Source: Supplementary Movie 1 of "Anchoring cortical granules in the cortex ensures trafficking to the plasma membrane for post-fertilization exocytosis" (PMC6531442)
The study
The authors use live and super-resolution microscopy of eggs from transgenic mice to follow cortical granules, secretory vesicles of about 200 nm that lie under the egg surface and release the protease ovastacin after fertilization. They ask how these granules behave between the egg cortex and the plasma membrane.

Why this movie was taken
It is part of the basic description of granules in the cortex of eggs without a mutation in the trafficking genes studied. The zona pellucida was removed and the egg was stimulated with SrCl2 to trigger exocytosis. Red is ovastacin-mCherry, marking cortical granules; grey is SiR-actin, marking F-actin; green is CellMask, a plasma membrane dye. This is one merged panel, a small enlarged region of a single confocal optical section close to the coverslip, deconvolved. There are 50 frames, 5 s apart, with the clock running from 0 to 245 s. Scale bar 2 µm.

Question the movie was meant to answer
How do individual granules, F-actin and plasma membrane behave over time near the surface of a stimulated egg, and is there any relation between them?

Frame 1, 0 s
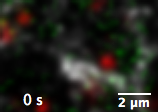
The mouse egg holds thousands of cortical granules under its surface, in and around an F-actin cortex that can both restrain vesicles and anchor or move them. At fertilization, calcium oscillations drive granules to fuse with the plasma membrane, and the released ovastacin cleaves ZP2 in the zona pellucida, helping to block further sperm. Here Sr²⁺ stands in for the sperm by inducing calcium oscillations, and removing the zona exposes the egg surface near the coverslip. The experiment asks whether single granules stay put, travel with actin or membrane, or fuse.

At clock 0, several granules still hold their ovastacin-mCherry, seen as compact spots blurred well beyond their true 200 nm. One bright granule sits at the edge of a dense F-actin band about 3–4 µm long, with a small CellMask-positive spot on its other side. Dimmer granules probably lie partly outside the section, though they could carry less cargo. F-actin is patchy, and CellMask is scattered and overlaps actin at one end of the band, perhaps where the section cuts a microvillus or membrane fold. The granule's closeness to actin suggests an association, but one frame cannot show attachment, docking or fusion; shared movement would be stronger evidence.

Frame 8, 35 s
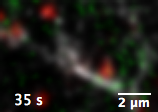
The F-actin cortex is remodelling and its granules move with it rather than emptying. The broad actin patch opens into strands, then gathers by about 20 s into a narrower, angled cable. The bright granule beside it shifts about half a micrometre the same way as the cable's CellMask-positive end and stays beside it, which strengthens the case for association. Tethering is one explanation, confinement in the same moving cortex another.

Of two granules on the far side, one travels about 1.5 µm in uneven steps and its neighbour less than half that, both roughly toward the cable. The lower granule moves differently, so whole-egg drift alone cannot explain the motion; myosin-driven contraction is a plausible guess. Diffuse ovastacin beside the patch gives way to faint signal overlapping the cable, perhaps a granule drawn in from another depth. CellMask overlaps the bright granule at 35 s, but its cargo remains, so fusion is not shown.

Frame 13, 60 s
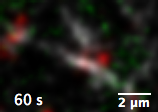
The cortical actin keeps rearranging, and the granules beside it keep their cargo but do not follow it rigidly. The bright granule stays almost still until 45 s, then shifts about 0.75 µm by 60 s in two steps: it first draws about 0.4 µm away while the F-actin cable beside it hardly moves, and at 55–60 s both move the same way. Their pairing survives, which fits a flexible link or a shared pocket of cortex better than tight binding. CellMask overlap with this granule disappears while its ovastacin remains, arguing that the overlap at 35 s was transient proximity, not fusion.

Ovastacin on the cable grows more distinct, peaking as a spot at 55 s, and the looser actin becomes a strand meeting the cable there. A second granule has probably been drawn onto the actin or into the section.

The mobile far-side granule reverses, travelling about 1.7 µm to its slower neighbour beside actin and CellMask, so the earlier motion toward the cable was not sustained. By 55–60 s a thin actin strand extends from the cable's near end toward this pair. The lower granule approaches the cable until 50 s, then appears to retreat. Such divergent paths suggest local forces, perhaps actin flow or myosin Va, implicated in granule transport in maturing oocytes (PMC5187413).

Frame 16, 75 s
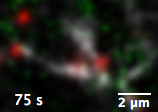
The actin scaffold around these granules is breaking and reconnecting, and one of its strands reaches out to a far-side granule. The strand from the F-actin cable's near end stops short of that granule at 65 s, but by 70 s it meets the small actin patch at the granule's side, forming a faint continuous link roughly 2 µm long that persists at 75 s. The granule and its patch travel about 0.8 µm in the direction the cable's near end swings, while its neighbour hardly moves and the pair separates from about 1.2 to 2 µm. This looks like the start of actin capture, although both could ride the same cortical flow and the faint link could partly lie in another plane.

The cable swings flatter and, between 70 and 75 s, a gap opens between its dense segment and its CellMask-positive end. The bright granule drifts only about 0.35 µm and stays above the detached actin–CellMask spot, while the looser strand that had met the cable now reaches the granule instead. This strand also came close at 65 s and pulled back by 70 s, so the contact may be brief.

Ovastacin remains on the cable and in the bright granules, so no fusion is shown. The lower granule disappears at the field edge, probably by moving out of view.

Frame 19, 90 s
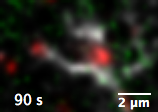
The actin scaffold reconnects and carries a granule inward. The far-side granule and its actin patch travel together about 1.3 µm toward the cable, rising from about 0.07 to 0.10 µm/s, with actin leading. The faint link between patch and cable thins at 80 s, then becomes a distinct strand by 85 s and thickens by 90 s, when actin also runs on to the CellMask-positive end, closing the earlier gap. Motion begins while the link is still faint and continues as it strengthens, so contraction or shortening of this link could pull the granule, though cortical flow could carry both. Its former neighbour, without a clear actin patch, instead moves about 1 µm by 80 s, then leaves the field, so the whole cortex is not simply drifting.

The looser strand withdraws from the bright granule and compacts nearby. Ovastacin leaves the cable and spreads toward that granule, which is larger and about a third brighter by 90 s. Two granules probably now overlap, though focus could contribute; merging is unproven. CellMask overlaps the bright granule at 80 s without cargo loss, again arguing against exocytosis.

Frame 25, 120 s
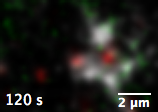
The actin network is contracting, gathering its granules closer together. The far-side granule is drawn another 2.5 µm or so toward the cable, at roughly 0.13 µm/s until 105 s, then slows to about 0.04 µm/s. Its actin link folds and shortens from about 4 to 2.5 µm, while the strand above the bright granule compacts into one patch. A retracting tether fits this better than a motor walking along a stable cable. Myosin II could drive it: myosin is not labelled here, but another movie of this study shows myosin IIA on most granules of stimulated eggs.

A trailing granule with no visible actin link moves about 1.8 µm the same way, mostly between 95 and 110 s, then also slows. Faint actin or flow of the wider cortex may therefore carry both. The bright granule shifts only about 0.3 µm, so whole-egg drift is unlikely.

By 95 s another strand connects the cable to CellMask-rich actin beyond it; by 120 s this network breaks into foci. The bright granule then looks smaller and about a quarter dimmer. Partial release or defocus could explain that, but its cargo remains.

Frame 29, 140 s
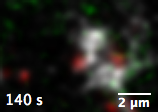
The actin network stops gathering its granules and reconnects around them. By 125 s the separate foci have become a continuous CellMask-rich band, which broadens into a looser mesh by 140 s. The upper actin patch moves about half a micrometre toward the drawn-in granule, and by 140 s a bridge joins it to the small focus at that granule's side. The granule itself hardly moves, which suggests retention by local actin.

The trailing granule, with no visible actin link, instead reverses and moves about 1 µm away, mostly before 130 s. The shared inward motion was therefore temporary, perhaps a pulse of cortical flow, and actin contact may help hold a granule in place.

The bright granule shifts about 0.5 µm, mainly after 130 s, toward the CellMask-rich actin. It looks larger again at 125–130 s, making partial release a less likely explanation for its dimming at 120 s than changing focus. CellMask overlaps its edge at 140 s, but its ovastacin remains, so fusion is still not shown.

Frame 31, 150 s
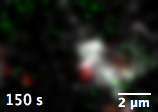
The actin scaffold contracts into a continuous cable and takes its attached granule along. The loose mesh sends a strand up to the drawn-in granule's focus by 145 s, then loses its outer fringe and thickens by 150 s. The upper actin patch and this granule move about 0.7–0.8 µm in the same direction, the granule at a steady 0.08 µm/s, and their contact broadens. The trailing granule shifts only about 0.3 µm, so a small cortical drift may contribute but does not account for the rest, which favours actin-linked movement.

The bright granule now loses much of its signal: its compact ovastacin spot becomes weak and elongated by 145 s and fainter still by 150 s, beside a CellMask- and actin-positive spot. Partial release at the membrane is possible. However, it recovered after dimming at 120 s, so tilting out of the section is equally plausible. Lasting loss would favour exocytosis without proving it; return would favour defocus.

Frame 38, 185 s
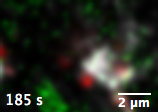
The actin network compacts around its granules, and the attached granule stays put rather than emptying. The upper actin patch sends out a strand about 2 µm long at 155–170 s, then loses it by 180 s as the patch draws toward the drawn-in granule. That granule shifts only about 0.4 µm, keeping its compact ovastacin spot at the actin edge, which supports retention. Another granule enters by 155 s and lingers at the network's lower end.

The formerly bright granule stays weak, briefly enclosed by an open actin–CellMask loop, but its ovastacin partly recovers beside the CellMask-positive spot at 185 s. Defocus therefore explains the earlier dimming better than complete release, though partial release remains possible.

The trailing granule fades by 170 s; a spot closer to the actin at 185 s may be its return. A CellMask-rich patch appears nearby at 175 s. It is far larger than one granule and about 1 µm from the fading site, so a membrane fold entering the section is likelier than fusion.

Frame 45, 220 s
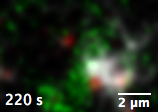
The plasma membrane now spreads through the section up to the actin network, and the attached granule sits between them without emptying. The CellMask-rich patch meets this granule by 190–200 s, then runs along the actin's flank and over its upper end by 215–220 s. It grows from roughly 2 to 9 µm² in this small field, whereas one fused 200 nm granule would add only about 0.13 µm², so the egg surface tilting or spreading into focus is likelier than exocytosis. This supports the membrane-fold reading of the earlier patch.

The attached granule overlaps CellMask at its edge from 190 s and more fully from 205 s, and moves only about half a micrometre, staying at the actin edge. Its ovastacin stays compact and close to its usual strength after a brief peak at 185 s; docking is possible, but this argues against release.

On the network's other side, the formerly bright granule keeps a spot against actin that fluctuates at about half its brightness before it faded, so defocus and partial release both remain open. The granule without visible actin, possibly the trailing one, moves about 1.3 µm alongside the network, mostly after 200 s, staying 1–2 µm from dense actin, and brightens, again contrasting with retention at actin.

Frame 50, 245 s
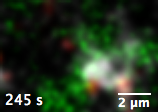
The actin network opens into an arch around a pocket, while plasma membrane keeps spreading around it and the two granules at its lower ends stay beside it with their cargo. The actin body loosens into a curved bridge by 230–235 s, and by 245 s actin and CellMask partly enclose the pocket. The CellMask-rich area grows from about 9 to 14 µm², first beyond the network's upper end and by 245 s on its far side as well, so more egg surface is probably entering the section. The attached granule shifts only about 0.3 µm and overlaps CellMask throughout, most at 230 and 245 s, without emptying. The formerly bright granule dims and spreads at 235 s, then by 245 s is compact and at about three-quarters of its 130 s brightness, which argues against complete release unless another granule has taken its place.

The granule without visible actin, if it is the same one throughout, wanders nearly 3 µm, including about 1.3 µm back toward the network at 230–235 s, yet ends close to where it began. Its mobility again contrasts with retention at actin.

Over the movie, granules repeatedly move or pause with nearby actin, probably through tethering, though shared cortical flow remains possible. No granule clearly fuses. In ovulated mouse eggs, Sr²⁺-induced exocytosis began about 16 min after the salt was added (PMC6310882); how long before clock 0 it was added here is not shown, so release may come later.

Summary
The egg's cortex holds ovastacin-filled granules in and around F-actin, which can restrain, anchor or carry them until calcium triggers release. Here that actin remodels within seconds, and nearby granules often follow it, loosely. From 0 to 60 s an actin patch narrows into a cable, and the bright granule beside it stays close, sometimes moving with it and sometimes drawing away first. By 70 s a thin strand from the cable reaches another granule's own actin patch; it fades at 80 s and is strong by 85–90 s. Between 75 and 120 s this granule is drawn about 4 µm toward the cable while the actin link shortens. It then lingers at the actin edge through 245 s, moving mainly when the network contracts at 140–150 s. A granule without visible actin wanders and reverses. A CellMask-rich sheet appears at 175 s, meets the actin by about 200 s and keeps spreading to 245 s, probably as egg surface enters the section. Ovastacin in the bright granule dims and partly recovers, but no granule clearly fuses.

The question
The movie answers the question partly. Granules in this region move in short bursts and pauses, and those next to F-actin tend to move or rest with it: compare 75 s, when a granule and its actin patch lie far from the cable with only a faint strand between them, with 120 s, when both have joined it, and 185–245 s, when it stays at the actin edge. This supports a physical association, as in maturing oocytes, where granules appear mostly bound to a moving actin network between bursts of transport (PMC5187413), although shared cortical flow could also contribute: a trailing granule with no visible link moved the same way at 95–110 s. The relation to plasma membrane is weaker. CellMask overlaps granules briefly at 35, 80 and 140 s, and one granule strongly at 205–245 s, without emptying it. One optical section cannot distinguish docking from overlap, and exocytosis is not shown.

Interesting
1. The granule drawn inward at 75–120 s first meets a thin actin strand, then approaches as that link thickens, folds and shortens. Contractile actin may capture and gather granules, perhaps through myosin II; another movie of this study shows myosin IIA on most granules of stimulated eggs. Confidence is moderate for actin-linked movement, low to moderate for the motor. Volumetric imaging with acute blebbistatin or latrunculin, and separately myosin Va inhibition, would test this.

2. The bright granule fades to about a third of its brightness at 145–150 s, stays weak, partly recovers at 185 s and regains about three-quarters by 245 s. Movement in depth probably explains this, although partial release or arrival of another granule remains possible. Confidence is moderate. Fast z-stacks with a pH-sensitive lumenal reporter would separate defocus from fusion pore opening.

3. CellMask concentrates on actin foci, notably at 120 and 185–245 s, and several contacts leave granules intact. These foci could be microvillar bases, membrane folds or endocytosed membrane. Confidence is low. Ezrin labelling, a membrane-impermeant surface label and correlative electron microscopy would identify them; simultaneous calcium imaging would show whether release had been triggered.

